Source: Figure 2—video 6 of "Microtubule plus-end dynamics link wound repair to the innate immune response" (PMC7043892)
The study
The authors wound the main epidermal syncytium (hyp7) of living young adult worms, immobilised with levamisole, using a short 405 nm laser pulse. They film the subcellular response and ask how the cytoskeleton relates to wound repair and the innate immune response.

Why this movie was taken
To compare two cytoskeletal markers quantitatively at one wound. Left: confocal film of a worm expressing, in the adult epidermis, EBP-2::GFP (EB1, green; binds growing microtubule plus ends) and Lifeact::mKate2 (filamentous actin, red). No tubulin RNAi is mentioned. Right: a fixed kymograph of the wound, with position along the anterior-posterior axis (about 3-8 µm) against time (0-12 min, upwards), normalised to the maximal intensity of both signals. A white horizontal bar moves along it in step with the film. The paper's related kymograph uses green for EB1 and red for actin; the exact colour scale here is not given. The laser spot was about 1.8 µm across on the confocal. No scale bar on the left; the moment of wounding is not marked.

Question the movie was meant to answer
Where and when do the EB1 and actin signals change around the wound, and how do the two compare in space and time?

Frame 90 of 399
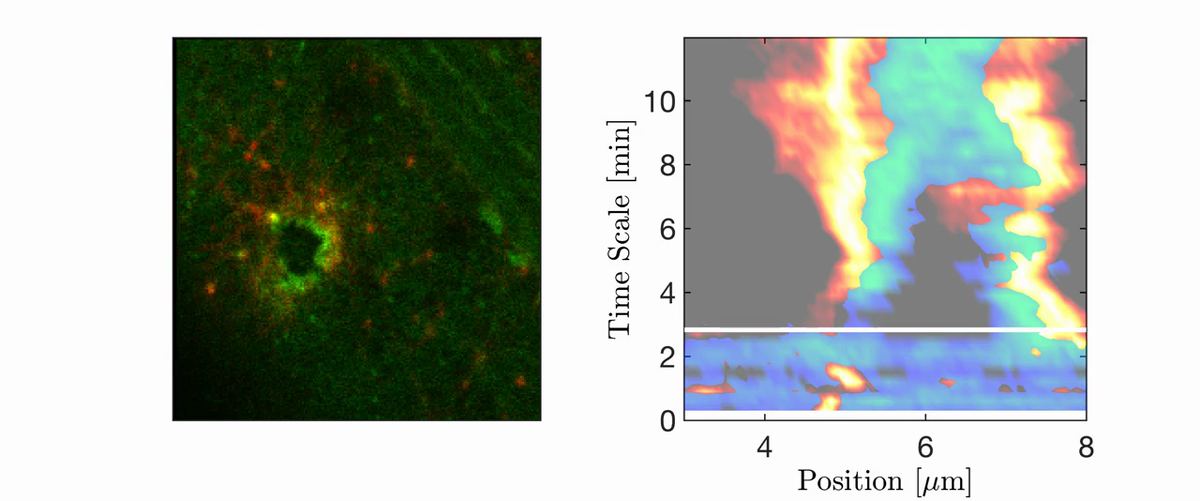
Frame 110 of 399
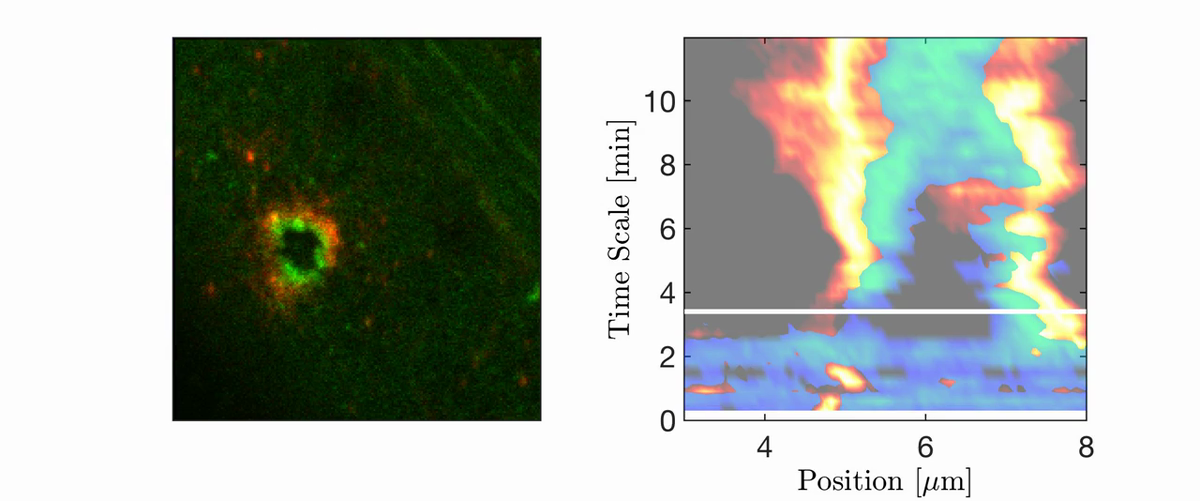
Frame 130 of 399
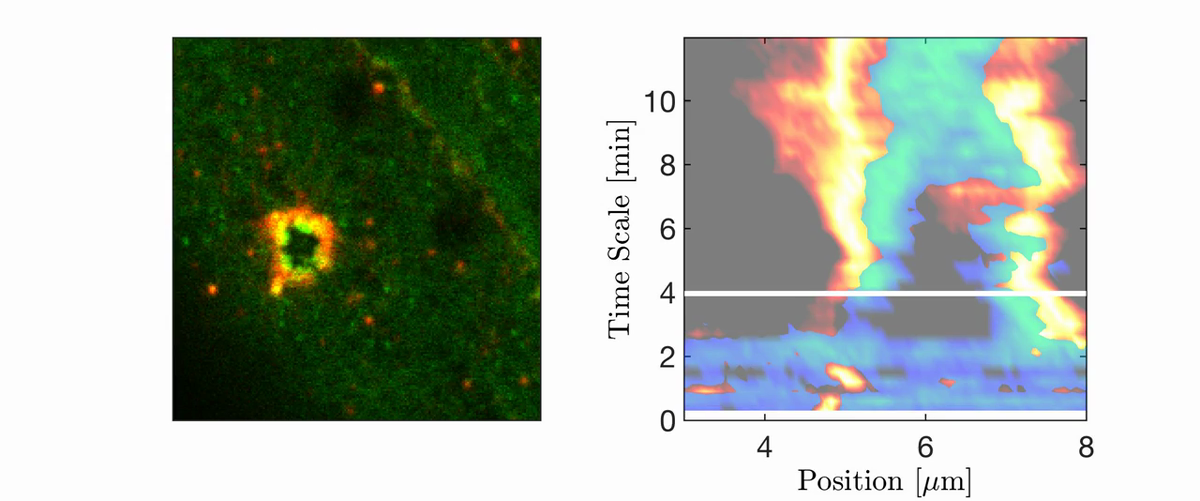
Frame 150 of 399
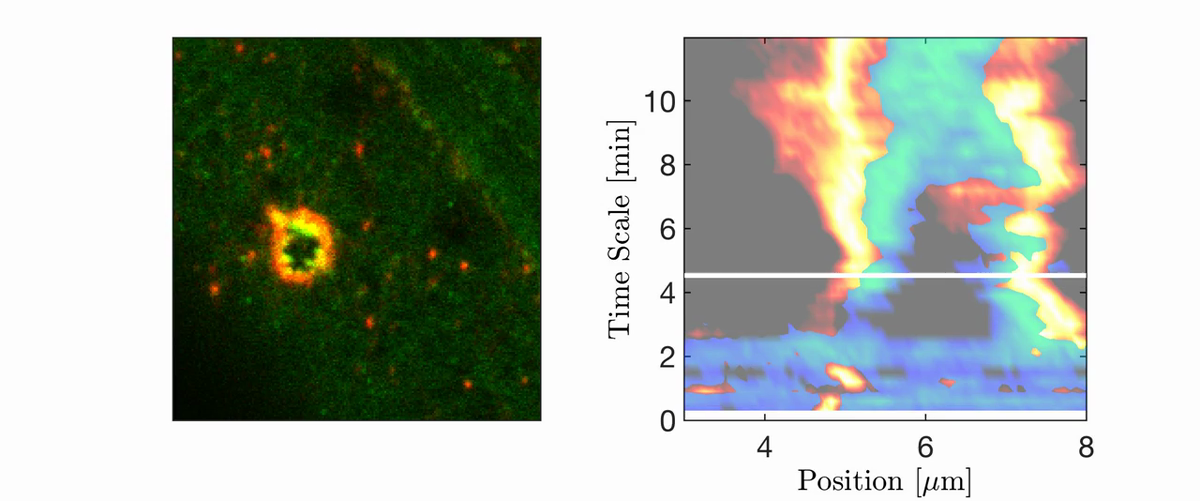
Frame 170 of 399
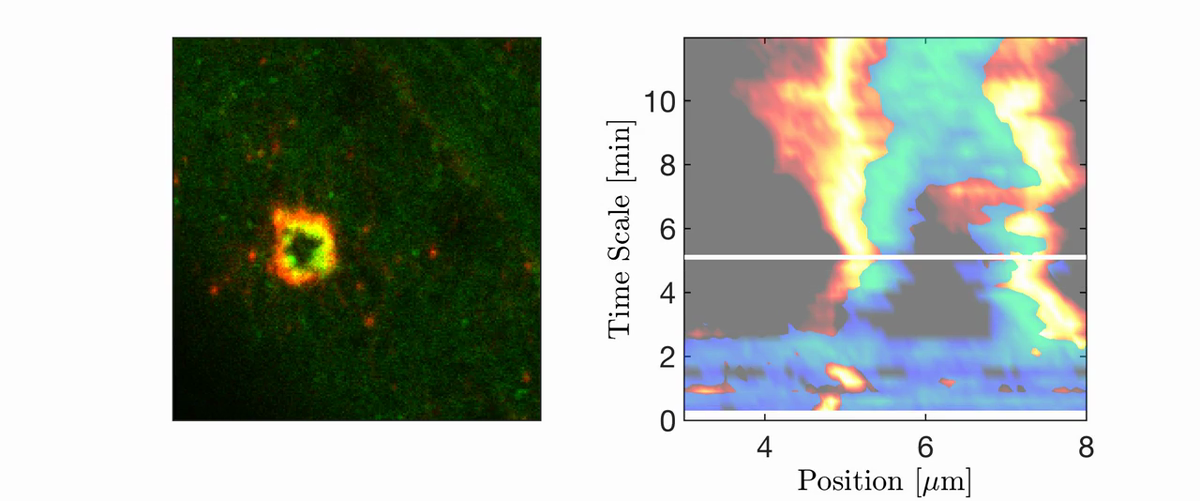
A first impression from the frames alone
Closure changes mode: both edges compact, then the gap fills inside a ring that stalls and widens. Both the actin outline and the gap narrow from about 2.8 to 4.5 min. Afterwards the outer outline stalls and widens while EBP-2-rich material fills the gap until about 8.2 min. A tightening purse-string alone would move both edges inward. In this epidermis the ring is known to depend on CDC-42 and Arp2/3 and to be restrained by myosin, so an inward-growing front is plausible (inference).

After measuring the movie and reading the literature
Worm skin wound fills inside a stalled ring
At one laser wound in worm skin the rim of the actin ring first draws in, then stops and spreads slightly while the hole fills; two of five wounds show the draw-in-then-stop sequence, only this one widens, and the source paper already plots the two speeds.

What could not be tested comes first. There are no z-stacks, no photobleaching to tell actin assembly from inflow, and no perturbation in this film. Only edges and brightness can be judged.

A wound in the worm's epidermal syncytium closes with an actin ring that does not need myosin pulling. The question was whether closure goes from both edges drawing in to filling of the hole inside a ring that no longer shrinks.

At this wound the pattern is there. From 2.3 to 4.8 min the actin ring's outer half-maximum edge moves from 47 to 35 px and its inner edge from 28 to 17.5 px. The outer edge then reverses to 42-43 px by about 8 min while the core fills. In barely saturated frames 190 to 250 the outer edge widens at all three thresholds tried, and gain-matched frames show the outer shell brightening.

Several measurements speak against a clean reading. Brightness resets occur at frames 70, 130, 200 and 260, with clipping afterwards. Blur could supply about 3 px of widening. With a fixed threshold the outline only grows, so early compaction depends on the measure, though the diffuse halo loses two thirds of its signal. Actin's inner edge goes 15.5, 11, 17.5, 15 px across the later resets, so actin appears to rise throughout the core more than to advance as a front. Only the EBP-2 inner edge advances clearly, and EBP-2's outer edge does not lastingly widen.

Counts set the limit. Of five wounds in four films, all fill. Two show drawing-in followed by stall (this one and the dynactin film). One, this one, widens. In fig2-video5 the outer edge keeps moving in, and in fig2-video4 it grows first; one of those two wounds gives conflicting values with different centres.

The authors report two regimes, fast then slow, for both markers, with EB1 ahead, and attribute closure to Arp2/3 polymerisation instead of a purse-string. Fig 2G appears to plot this wound and shows the left actin band drifting outward. Their methods follow intensity peaks, and Fig 8 calls the whole period ring closure. A review describes myosin-independent treadmilling in frog oocytes, in which the outer edge should follow inward.

My reading (inference, about 55%) is halo condensation, then infilling inside a stopped rim. A switch of mechanism is not shown. What is left as new is small: the outer rim measured separately, stalled in two of five wounds and widened in one. It needs unsaturated z-stacks, photobleaching and more wounds.

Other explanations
1. Gain resets, clipping or focus make most of the widening: about 20%. For: resets at frames 130, 200, 260; blur can add 3 px; widening absent in the other 4 wounds. Against: present in low-saturation frames 190 to 250 at three thresholds, and in gain-matched frames; texture contrast kept.
2. One unchanging process, early compaction being the ring outshining the halo: about 15%. For: fixed threshold shows growth only. Against: the halo loses about two thirds of its signal.
3. Membrane or tissue bulging into the focal plane: about 7%; cannot be excluded without z-stacks.
4. Purse-string throughout: about 3%. Against: rim and gap part company here after about 4.8 min; published genetics show myosin restrains closure.

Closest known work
Nearest, opened: PMC7043892 (source). Same: this wound, two regimes, EB1 ahead of actin, no purse-string. Left as new: only the separate measurement of the outer rim, with stall in 2 of 5 wounds and widening in 1 of 5. PMC7855202 (review, opened): C. elegans wound ring from CDC-42 and Arp2/3 polymerisation, opposed by RHO-1 and myosin (citing Xu and Chisholm 2011, not opened); no edge kinetics in passages read. PMC9497110 (review, opened): actin treadmilling, gain inside and loss outside, closes frog oocyte wounds without myosin (citing Burkel 2012, not opened); differs in that here the outer edge does not follow inward. PMC3820245 and PMC6636100 (abstract openings only): two actin phases in frog embryo wounds; actin repair in HeLa cells.

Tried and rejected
Early values in a check (frames 80-120) discarded: centre locked on a spot; remeasured with a fixed centre. Tracking a rim spot for flow failed: about 2 px inward over frames 80-120, then the tracker jumped. Re-centring on the darkest spot failed for fig4-video1 after frame 340 and for fig2-video4 right, where the gap had closed or the tracker drifted. Kymograph colour segmentation was noisy on the right edge. Rejected: saturation as the sole cause of widening. Dropped: my earlier statements that the actin inner edge advances gradually and that a nearly still outer edge is seen in every other film.

